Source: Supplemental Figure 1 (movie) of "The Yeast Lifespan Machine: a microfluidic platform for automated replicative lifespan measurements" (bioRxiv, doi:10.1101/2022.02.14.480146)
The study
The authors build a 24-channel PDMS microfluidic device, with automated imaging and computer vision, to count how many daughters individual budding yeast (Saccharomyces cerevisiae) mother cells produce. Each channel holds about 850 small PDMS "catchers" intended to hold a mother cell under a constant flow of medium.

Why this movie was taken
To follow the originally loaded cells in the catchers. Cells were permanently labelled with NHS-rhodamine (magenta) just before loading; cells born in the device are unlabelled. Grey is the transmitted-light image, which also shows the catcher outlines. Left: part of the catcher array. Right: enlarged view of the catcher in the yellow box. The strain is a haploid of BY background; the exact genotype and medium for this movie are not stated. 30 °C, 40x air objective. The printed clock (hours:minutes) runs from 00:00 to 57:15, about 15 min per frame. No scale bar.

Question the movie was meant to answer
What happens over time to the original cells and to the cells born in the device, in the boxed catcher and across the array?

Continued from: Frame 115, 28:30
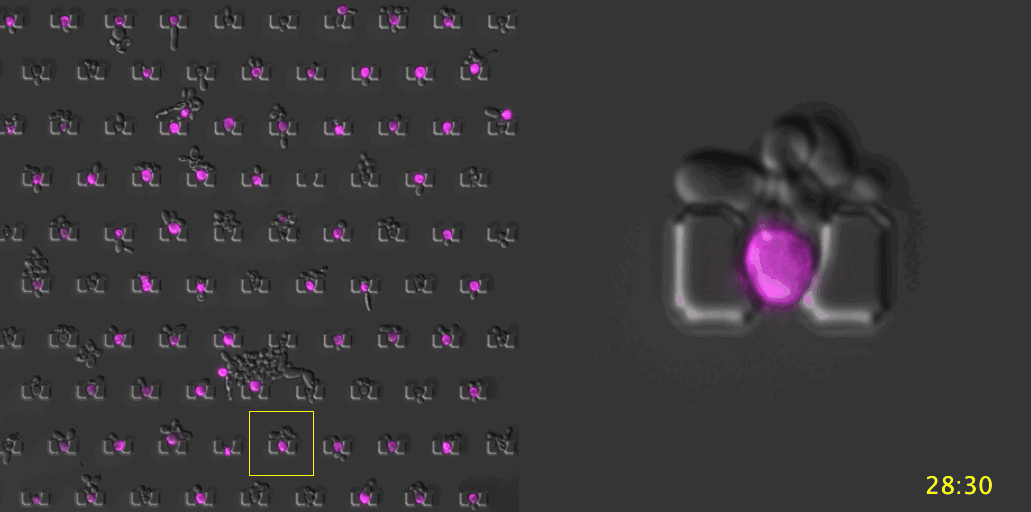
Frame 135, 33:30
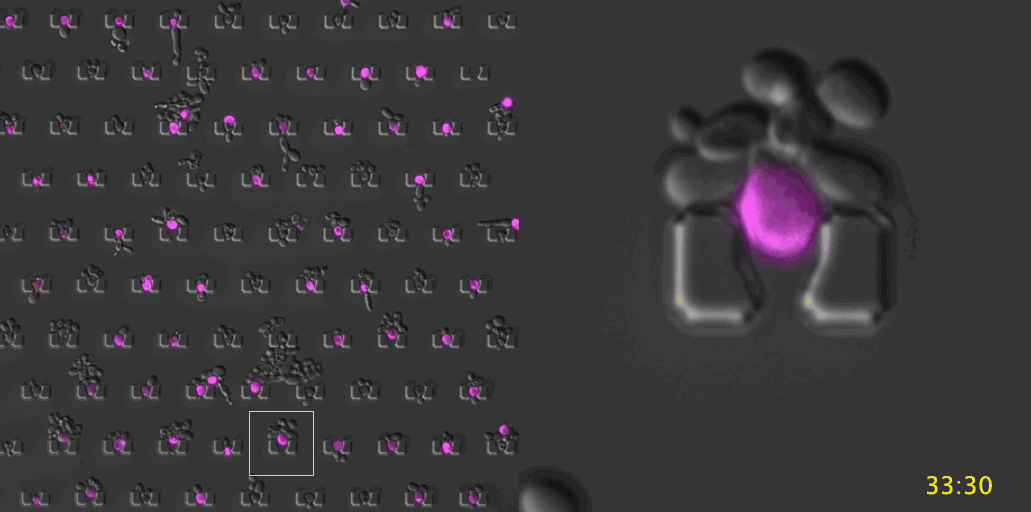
The boxed founder is losing her hold at the outlet. She rounds and rises slightly by 31:00, stays there through 32:45, then jumps to the mouth by 33:30, leaving the funnel empty beneath her. She also looks larger, as ageing yeast mothers are known to become, so growth against the tapering walls may have helped lift her; a turn or focus shift could exaggerate this. The final jump is too quick for growth alone, and probably reflects a push or pull from the crowd, or disturbed flow. No bud is visible below her. She is now exposed to washout, reviving my 06:45 concern.

The dark crowd grows from about three cells at 31:00 to seven or so at 31:45, faster than division allows, so most were caught or shifted into view. The clump upstream swells until 32:45, then loses much of its mass by 33:30, while loose cells appear near the boxed catcher; shed cells are a plausible source of earlier arrivals. Elsewhere, several more labelled founders disappear.

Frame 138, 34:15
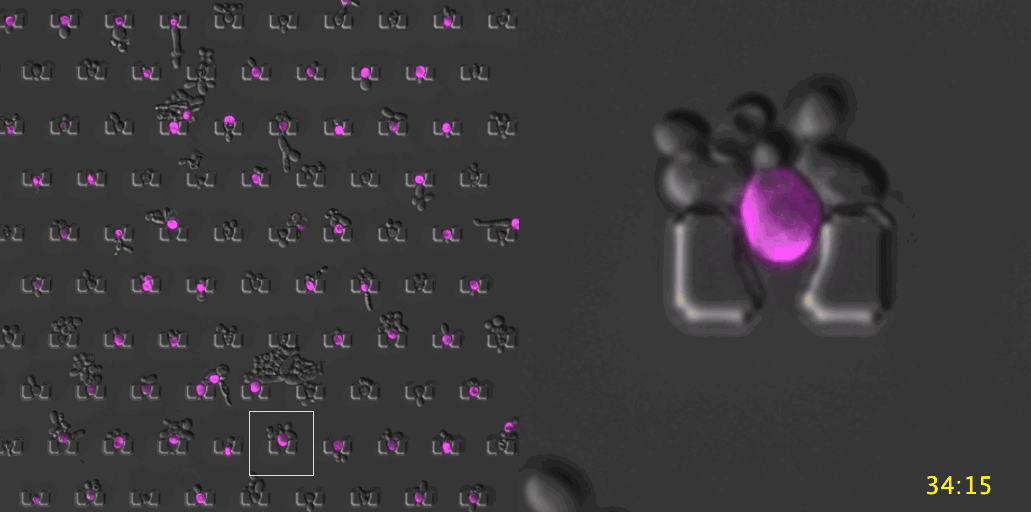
The boxed founder keeps her new place in the mouth instead of being swept away, so the exposure I feared at 33:30 has not yet cost her place. Flow and the crowd probably press her inward, and she is now too broad to slip back easily toward the outlet. The funnel beneath her remains empty, which argues against a bud pushing from below.

Her neighbours turn over faster than she moves: the outer crowd shifts or sheds large cells between 33:45 and 34:00. By 34:15 a small unlabelled body stands against her mouth-facing side. A pale edge was already there, so this could be her bud or a neighbour exposed by the rearrangement; no neck shows.

On one shoulder, a small dark cell enlarges steadily in place over 45 minutes, probably as a bud of a device-born cell. The upstream clump loses more cells, and a labelled cell perched above another catcher disappears, consistent with washout.

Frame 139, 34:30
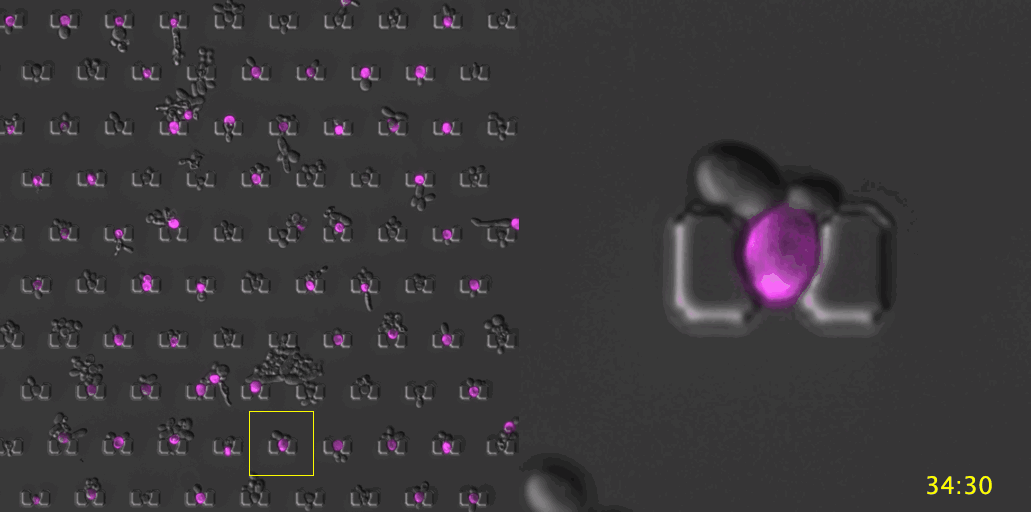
The founder slips back down the funnel as most of the device-born crowd above her leaves within 15 minutes, so my 34:15 view that she was too broad to return easily was wrong. I also assumed the crowd pressed her inward, but her descent as it clears suggests that some of those cells were instead propping or pulling her out. Flow into the funnel then probably pushed her down. She looks slightly narrower between the tapering walls, as a turgid but deformable cell would, and now sits just above the outlet, better sheltered than before.

Only two unlabelled cells remain: a large oval one on one shoulder and a smaller one against her mouth-facing side. The smaller may be the possible bud seen at 34:15, shifted or grown, which would fit a daughter still attached to her, but no neck shows. The large cell could be a rearranged neighbour or a new arrival. Losing so many cells at once fits washout of a loosely joined group, not death.

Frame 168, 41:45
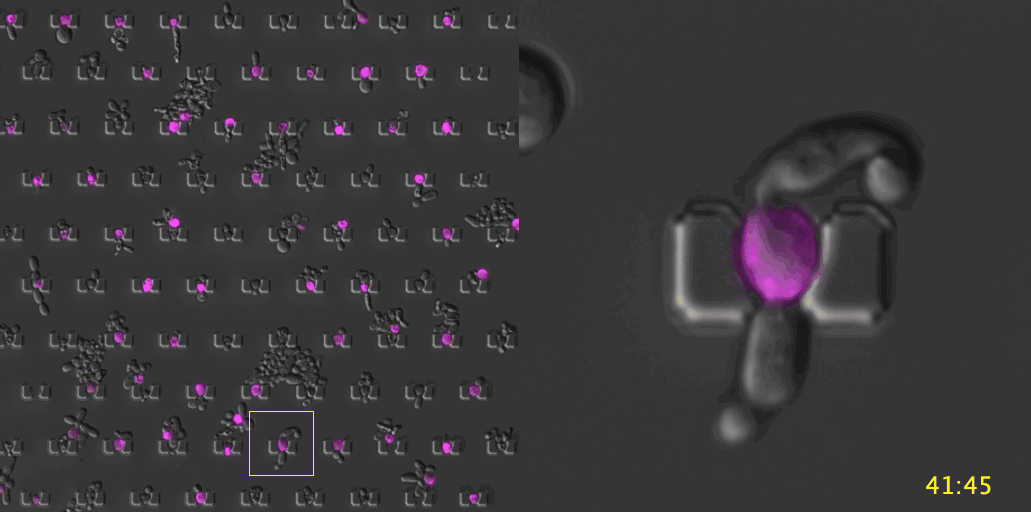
The founder is still dividing late in her life, and her daughters now elongate and stay joined to her. From 34:30 the small body against her mouth-facing side lengthens in place, and by 37:30 it is a curved cell longer than she is. It stays when the other two mouth cells leave between 37:15 and 37:30, so it is probably her daughter, incompletely separated. It elongated in open space, so confinement alone cannot explain its shape; elongated daughters are known from one ageing route.

She rises as cells build up at the mouth by 37:00 and drops as those two leave, supporting the idea that the crowd props her out. She lifts again at 37:45 without them, perhaps tugged by the attached cell, then settles deeper at 38:00.

At 38:00 a small unlabelled bud pokes through the outlet. It lengthens into a rod by 40:30 and carries its own small body, probably a bud, at its tip by 41:45. Hanging downstream without washing away, it must be tethered, making this the clearest daughter yet. She either turned or chose a new bud site. A small body also becomes distinct at the far end of the curved cell. With no other new bud from her in nearly four hours, her cycle has probably slowed, as described for the last few divisions of ageing mothers [PMC3493551].

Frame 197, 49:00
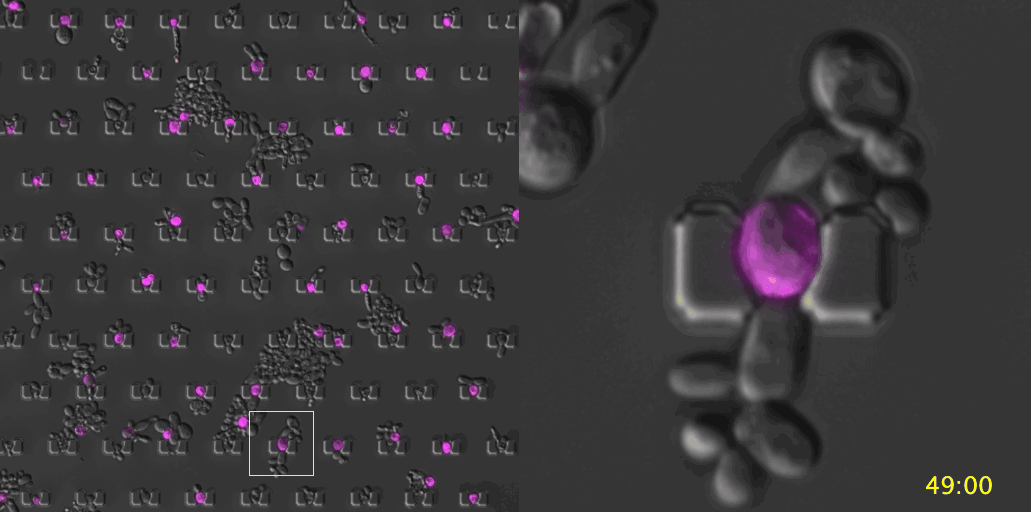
The founder appears to have slowed sharply or stopped dividing, while her attached descendants keep budding. She holds her place for over seven hours with no recognisable new bud, far longer than her likely earlier cycles. She stays rounded and, if anything, widens slightly, so there is no sign of collapse. This favours a living but arrested cell, although buds could be hidden among the attached cells.

The rod at the outlet neither lengthens much nor leaves, probably because septation from her is incomplete. Cells build up at its far end by 44:15, thin to two large ones by 47:45, then number four at 49:00. It, or its progeny, is therefore probably dividing and shedding cells into the flow.

On the mouth side, an outer cell swells quickly between 42:15 and 43:15, showing that the 41:45 curved cell was probably at least two joined cells. More cells appear within single frames at 44:15 and 44:30, too fast for growth, so they were probably caught; those over the founder leave by 45:30 and the rest barely change afterwards. That lineage has probably stalled, perhaps through inherited ageing damage.

Across the array, the upstream clump enlarges toward neighbouring catchers while a few more labelled founders disappear.

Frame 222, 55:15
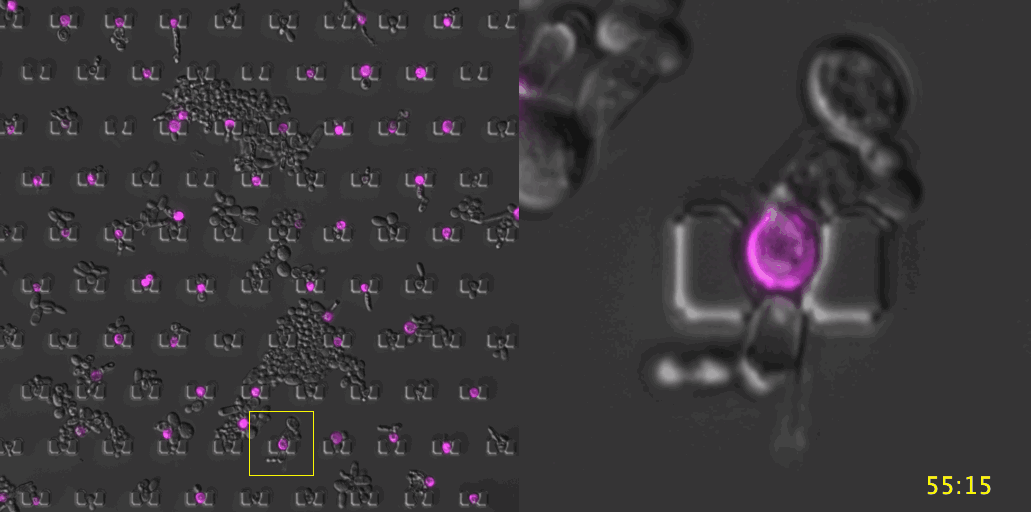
The founder has died: between 49:00 and 49:15 she shrinks abruptly in place, losing about 15% of her width, her interior turns uneven and her rhodamine concentrates into a brighter rim. Such a change within one frame is how death is scored in other lifespan devices [PMC9444243]. A ruptured membrane would release turgor and let the stretched wall recoil, packing the same bound dye into less area; focus may add to the brightness. Her intact turgor until then suggests that the quiet hours before were late senescence rather than unnoticed death. The pale cell joined to her mouth side crumples within the same 15 minutes, perhaps because its cytoplasm was still continuous with hers.

The rod at the outlet outlives her by about three hours. A cell at its side keeps lengthening until 49:45, and after its far cells leave by 50:00 the rod grows a new bud from about 50:45 to 52:00. Its cytoplasm was therefore probably sealed off, with only the walls still joined. At 52:15 the rod abruptly fades to an outline and its bud pinches into two blobs, after which neither grows, so both probably died too.

Elsewhere, device-born clumps keep expanding, so conditions still support growth and a general failure of the medium is unlikely.

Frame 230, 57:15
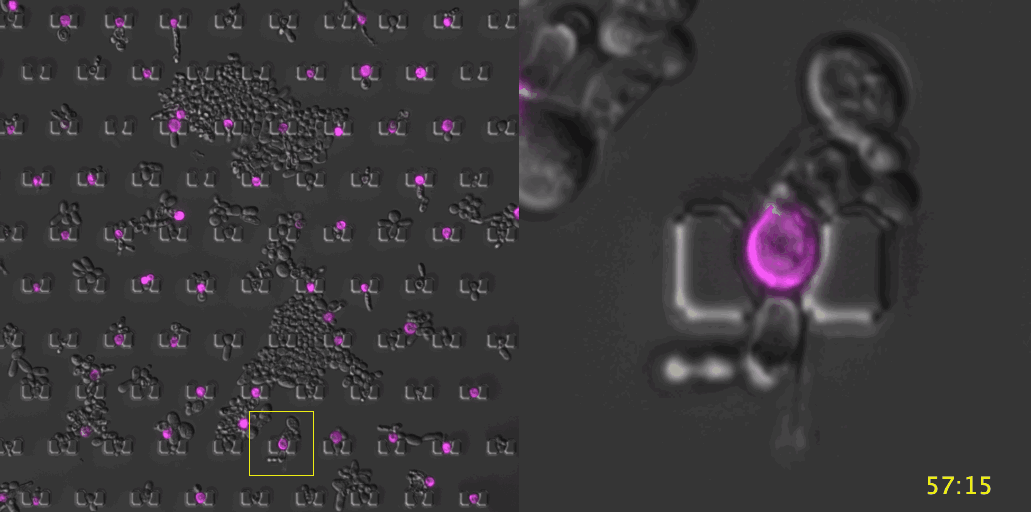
The dead founder stays in her catcher as an inert, shrunken shell. She neither swells back nor buds over two hours, supporting the 55:15 reading of death. Her persistent rhodamine shows that the label reports identity, not viability: the dye is bound to wall material, which can outlast the cell. The shrunken rod and blobs at the outlet also stay put, probably held by joined walls.

The large oval cell on her mouth side keeps a full outline while its internal granules and compartments shift between frames. It is probably still turgid and may be alive, although particles can also jiggle in a dead cell, and it forms no clear bud. The small cell beside it briefly protrudes at 55:30 and then recedes, more like movement or tilt than growth.

Elsewhere, device-born cells keep dividing: the upstream clump spreads over neighbouring catchers, while another clump sheds cells. Labelled founders mostly hold their places, so early losses were mainly displacement of loosely held cells, while the boxed founder stayed long enough to be followed to death.

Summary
A budding yeast mother keeps her stained wall while building each daughter mostly from new material, so rhodamine marks founders and daughters are dark. At 00:00 all 95 catchers in view hold labelled founders, often in clusters. In the boxed catcher, the shoulder and mouth founders are displaced by 03:45, probably by growth beneath them plus flow. A weakly stained cell lasts until between 06:45 and 07:00.

One founder wedged near the outlet remains. Dark cells above her repeatedly build up and clear, probably her descendants mixed with arrivals from upstream. She enlarges, rises to the mouth at 33:30 and slips back at 34:30 as the crowd leaves. A cell on her mouth side, probably her daughter, then elongates by 37:30 without leaving. At 38:00 she buds through the outlet, and this daughter becomes an attached rod. No new bud is recognisable from her after that. She shrinks abruptly between 49:00 and 49:15, probably dying, and remains as a labelled shell at 57:15, while device-born clumps grow elsewhere.

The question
The movie answers this partly. Many founders leave early, mostly by displacement: labelled area per catcher falls about fourfold by 06:45, leaving mostly one labelled cell near each outlet. Founders continue to disappear later for unseen reasons. Catchers holding label number about 86 at 06:45, 74 at 14:00 and 51 at 57:15. Device-born cells mostly wash away, but some stay attached and others form clumps spanning catchers.

In the boxed catcher the outcome is clear: one founder is retained from 00:00 until her probable death by 49:15, and her shell stays to the end. Her daughter count is not clear, because 15-minute frames, crowding and captured cells hide parentage. Without a viability marker, survival across the array is also unknown.

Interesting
The founder's last two likely daughters, one on the mouth side (34:30 to 37:30) and one through the outlet (38:00 to 41:45), both elongate and stay attached. The first did so in open space, so shaping by the outlet cannot be the whole cause; an ageing route with elongated daughters and failed septation could be. I am confident of the shapes, less so of the cause. Septin and septum markers, in wide and narrow outlets, would separate these.

When she collapses (49:00 to 49:15), the cell joined to her mouth side crumples within the same 15 minutes, whereas the rod outlives her, buds from about 50:45 to 52:00 and then fails abruptly at 52:15. Shared versus sealed cytoplasm could explain this, but coincidence is possible. Photoactivating a cytosolic protein in the mother, with propidium iodide to time death, would test it.

Dark clumps engulf several catchers by 57:15. They could arise from incomplete separation, cell adhesion or simple trapping, and could alter nutrients for founders inside; clumps that block flow are a known problem in such devices [PMC11657196]. Growth is certain, the cause is not. Chitinase or EDTA treatment, sequencing clump cells, and comparing division rates of enclosed and exposed founders would help.

